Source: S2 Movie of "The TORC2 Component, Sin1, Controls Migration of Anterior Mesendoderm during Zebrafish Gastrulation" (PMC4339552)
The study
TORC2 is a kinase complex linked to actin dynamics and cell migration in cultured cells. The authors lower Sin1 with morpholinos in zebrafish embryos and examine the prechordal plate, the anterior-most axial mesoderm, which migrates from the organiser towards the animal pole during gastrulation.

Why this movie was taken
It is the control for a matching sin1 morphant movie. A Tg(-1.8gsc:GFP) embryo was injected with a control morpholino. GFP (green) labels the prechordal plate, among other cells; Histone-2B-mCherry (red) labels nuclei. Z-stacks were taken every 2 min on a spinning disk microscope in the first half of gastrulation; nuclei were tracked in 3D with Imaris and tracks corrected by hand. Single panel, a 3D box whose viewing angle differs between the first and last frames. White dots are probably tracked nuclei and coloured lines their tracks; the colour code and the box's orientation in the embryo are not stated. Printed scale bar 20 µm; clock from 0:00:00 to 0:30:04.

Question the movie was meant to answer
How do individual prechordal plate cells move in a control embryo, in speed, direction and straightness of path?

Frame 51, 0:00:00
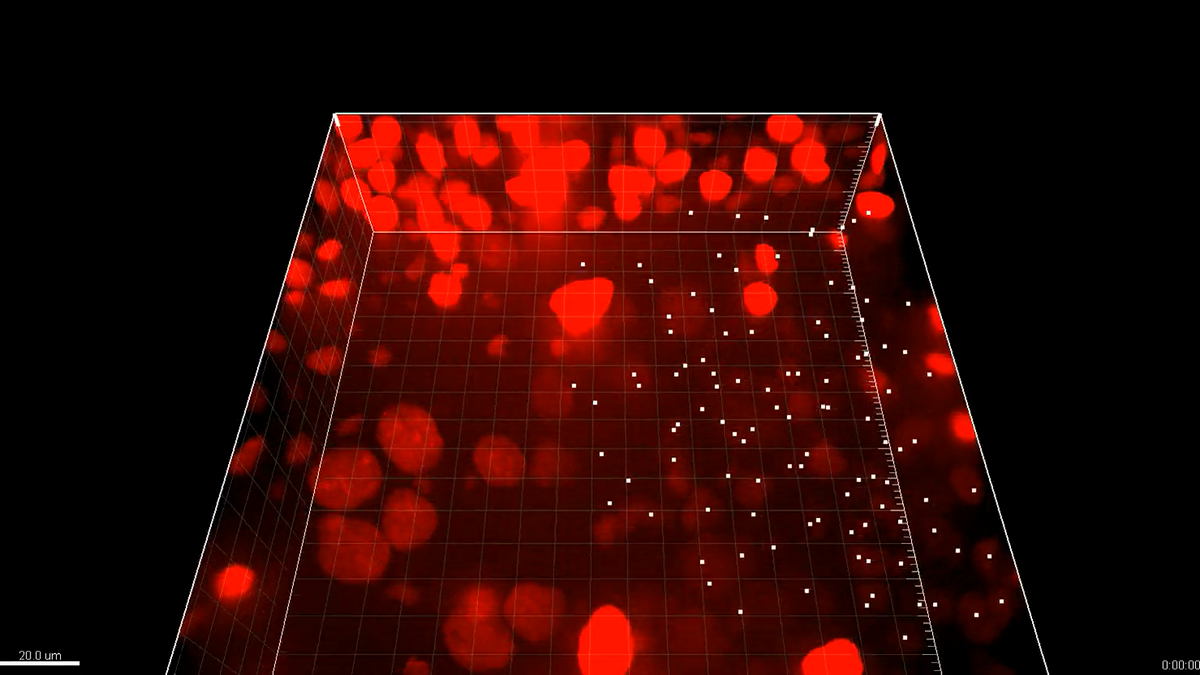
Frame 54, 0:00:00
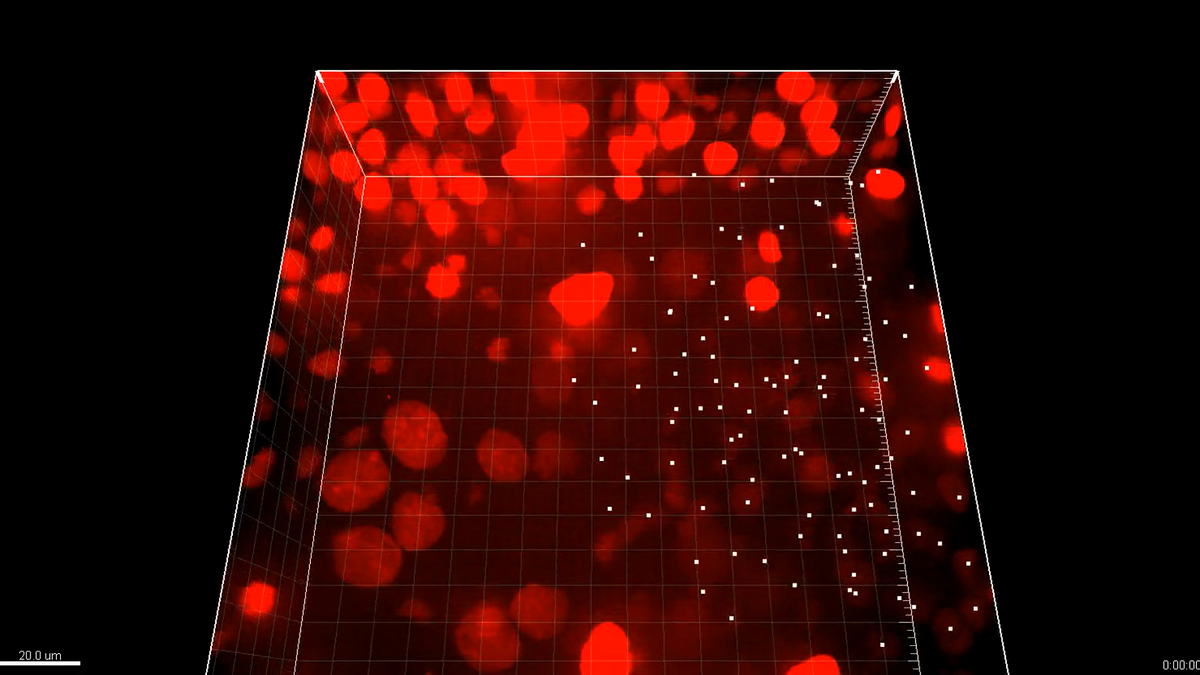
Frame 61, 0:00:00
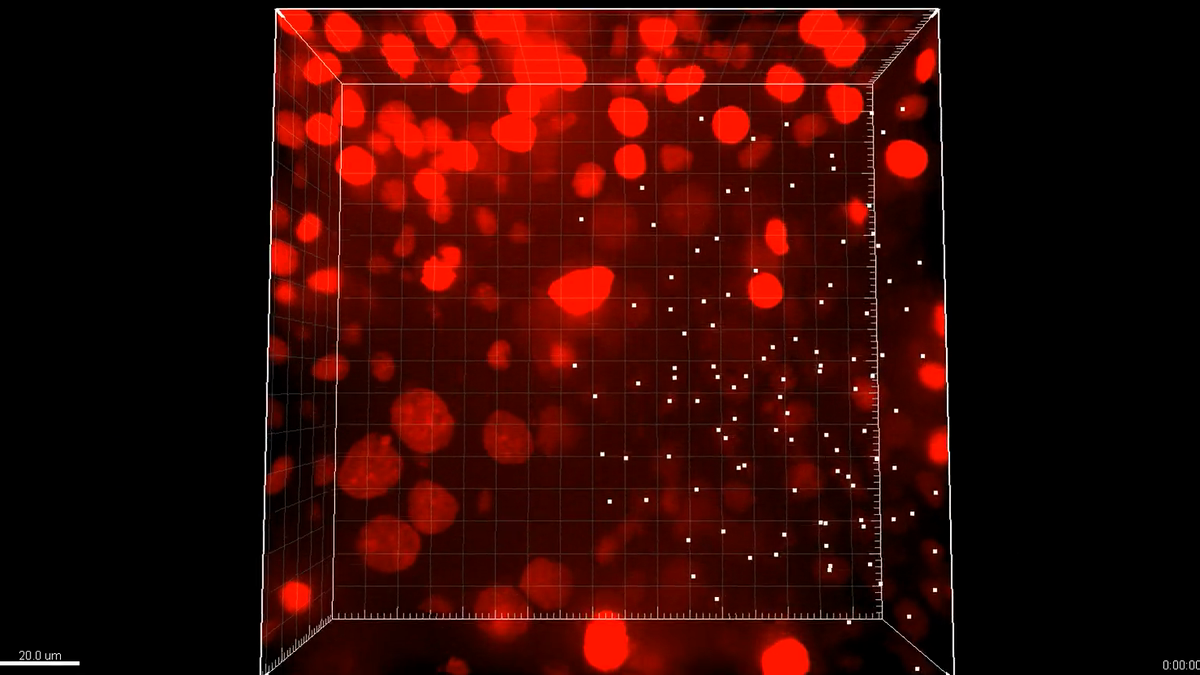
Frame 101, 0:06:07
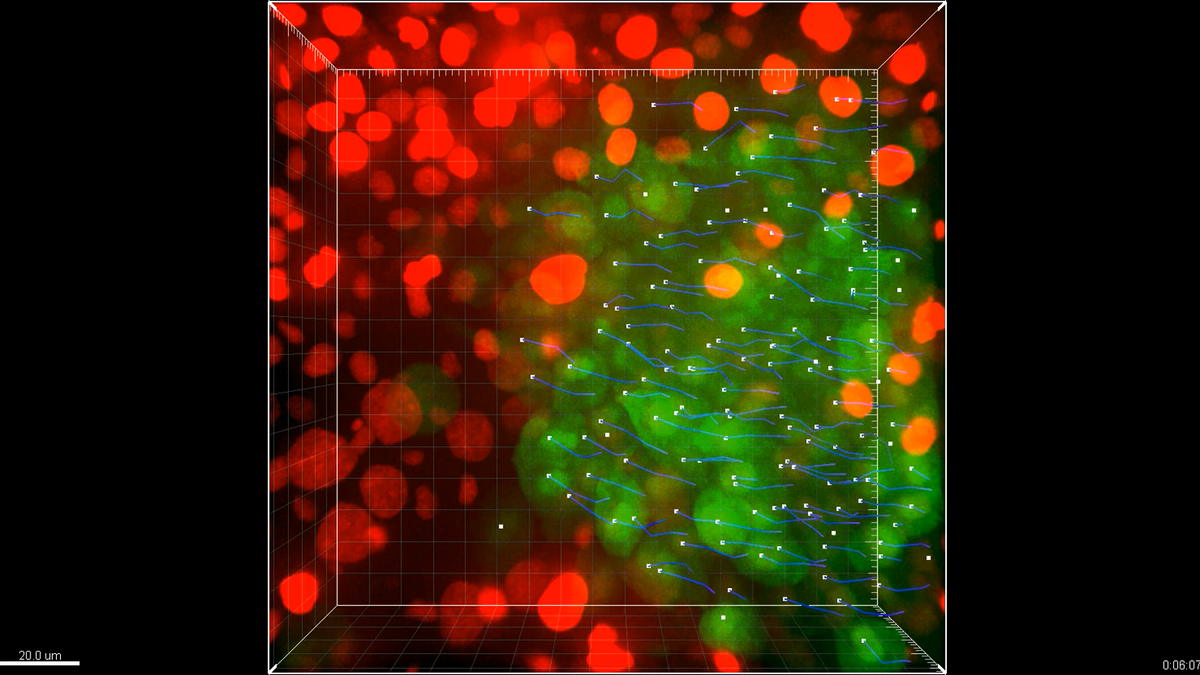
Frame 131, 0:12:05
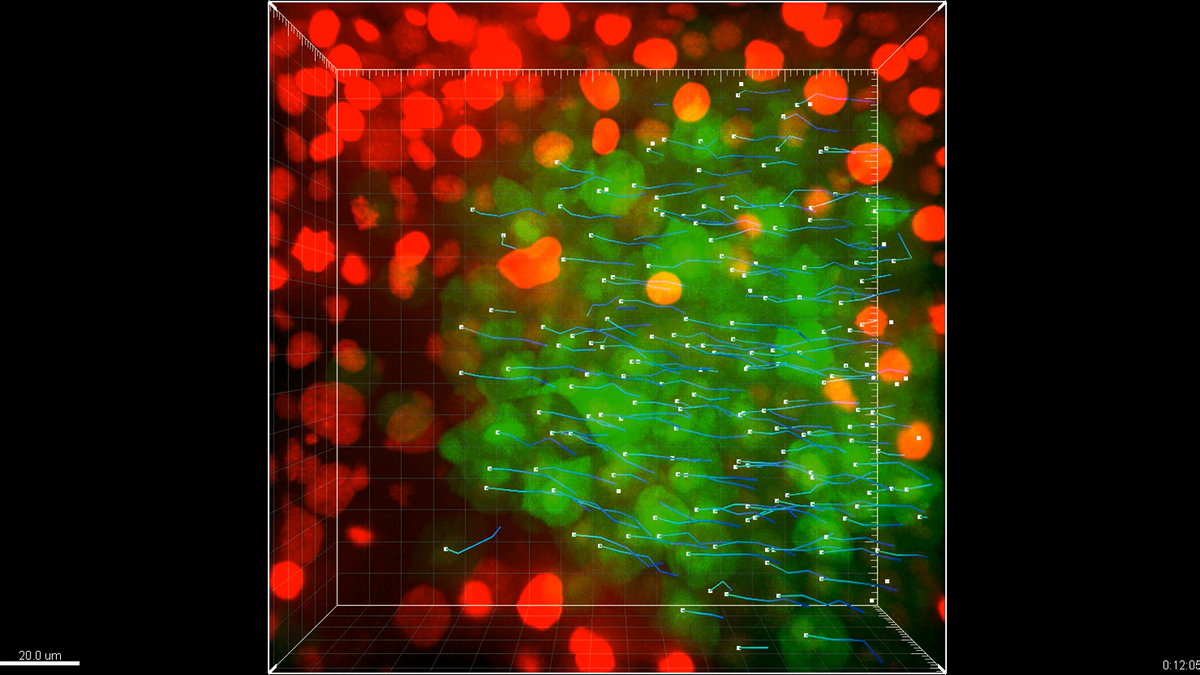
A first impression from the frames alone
A pale nucleus slides past an isolated gsc:GFP cell at roughly twice its speed. Seen: at 0 min the pale nucleus and the GFP body overlap. By about 8-14 min they are clearly apart, and the pale nucleus has gone farther forward. By eye, it covers about 20 µm in 12 min and the GFP body about 10 µm. Inference: this nucleus does not belong to that GFP cell, and the two lie in different layers or compartments. The movement is more than passive drift of everything ahead of the plate. If the pale nuclei are yolk syncytial, which is known to lie beneath mesendoderm, the substrate moves forward while an isolated cell on it lags. Part of the plate's speed could then come from a moving substrate. This is new relative to the notes, which treated the pale nuclei only as nearly keeping pace with the plate.

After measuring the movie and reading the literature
Lone GFP cell lags, then divides
In one control embryo, one GFP cell just ahead of the prechordal plate moves about half as fast as the large pale nucleus beside it for eight minutes, then splits in two, and the two halves move forward at about the pale nuclei's speed.

What could not be tested comes first. The GFP cell's depth and its contact with the yolk are unknown, its speed before the movie is unknown, and there is no second lone dividing cell in this movie or the four others. Everything below rests on one cell.

The first reader saw a pale nucleus slide past a lone GFP cell at twice its speed. That is right for the first 8 min: 27 px against 50-54 px. But the GFP body then divides. Its outline is round at 2-6 min, long at 8 min, and two bodies of about half the area at 10-12 min. Red fragments agree but are overlapped by other nuclei. The body followed to 14 min is the rear daughter. Averaging both daughters, the family covers 88 px in 14 min and the pale nucleus 104-111, a ratio of 1.2-1.3. From 8 to 14 min their speeds match (10.3 against 9.1-9.6 px/min), and from 12 to 20 min the rear daughter gains on the next pale nucleus (10.5 against 7.5-8.1). A lasting slip is not supported. Drift (at most 2.6-3.2 px/min) and perspective (about 7 px per 10 um, inferred) do not explain the lag.

The likeliest reading is a mitotic pause. The lag falls in the round phase and ends soon after the split. Two measurements weaken this. The pale nuclei also sped up, from 6.7 to 9.6 px/min, though the GFP family changed more. And a mostly separate GFP cell that did not divide was also slower than the pale nucleus, 5.1 against 6.7 px/min, so isolation may contribute. I put mitosis as main cause at 65%.

That nucleus and GFP cell are separate objects holds. The pale nuclei are large, lobed and about 14 um deeper than two small nuclei nearby, so probably yolk syncytial, on rough geometry. Whether a moving yolk surface helps carry the plate cannot be told. Five usable pale-nucleus tracks of eight move at 7.3-7.8 px/min, close to the plate's 8.7. A passive cell at half speed speaks against carriage only if it touched the yolk.

The paper states that mitotic cells within the plate hardly slow, and that gsc:GFP endodermal cells wander on the yolk syncytial layer. Figs 1-4 do not show this cell. What is left is one case of a lone dividing cell that lagged and recovered: ordinary cell biology, of modest interest.

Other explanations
1. Isolation, not mitosis, slows the cell. For: the non-dividing separate cell moves 5.1 px/min over 0-8 min, also below P1. Against: it is faster than the mitotic cell (3.4), and the daughters, still ahead of the plate, go 10.3. It has protrusions and touches the plate at times, so it is a weak control. About 20%.
2. Lasting slip of a cell on a faster yolk surface (first reader). For: twofold lag at 0-8 min; the family is still 1.2-1.3 times behind over 14 min. Against: equal speed from 8 to 14 min, and rear daughter faster than P2 at 12-20 min (n = 1). About 10%.
3. A moving yolk surface carries the plate. For: 5 of 8 pale nuclei seeded gave usable tracks, all 5 at 7.3-7.8 px/min (P1, P2 to 14 min; P3-P5 to 10 min), near the dots' 8.7; P6, four intervals only, 6.6; P7 and P8 failed. Against: the round cell moved at half P1's speed, but whether it touched the yolk is unknown, so this does not exclude carriage. The reverse cause (mesendoderm moving yolk nuclei) is equally open. Cannot tell.
4. Perspective or depth change: below 5%.
5. The pale nucleus belongs to the GFP cell: against, they separate and P1 does not divide; below 3%.

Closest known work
PMC4339552 (opened; nearest): same transgenic; cites that mitotic plate cells lack protrusions and hardly slow. What differs: this one cell is outside the plate and moves at half the speed of the nucleus beside it. What is left as new: that single case, and its 2-fold, transient lag.
PMC12227548 (opened, keyword passages): mesendoderm-neurectoderm forces; nothing returned on the yolk syncytial layer or mitosis.
Abstracts only, not opened: PMC6365057, PMC6023614, PMC7609436, PMC5010735, PMC2994655 (mesendoderm or plate motility); PMC7058935 (yolk syncytial nuclei disturbed).
From memory, not found or tested: Dumortier 2012, D'Amico and Cooper 2001, Carvalho 2009. The original data on mitotic plate cells (ref 35) were not read.

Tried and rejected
Template tracks of P7 and P8 rejected: about 2.5 px/min, slower than the nuclei visibly moved, so there is no local pale-nucleus reference beside the non-dividing GFP cell. P1 after 14 min not used: it barely moves (318 to 311) and changes outline by the box edge. Bleed of red into green is about 10%; subtracting it moves the mother's centroid by 2 px at most. Threshold front position uneven, not used. Dot links have an 8 px tolerance; only medians used. Dot depths too poorly solved to say that pale nuclei lie under the plate. The small nuclei's layer is inferred; one of the three had a failed depth fit (error 14.5 px).

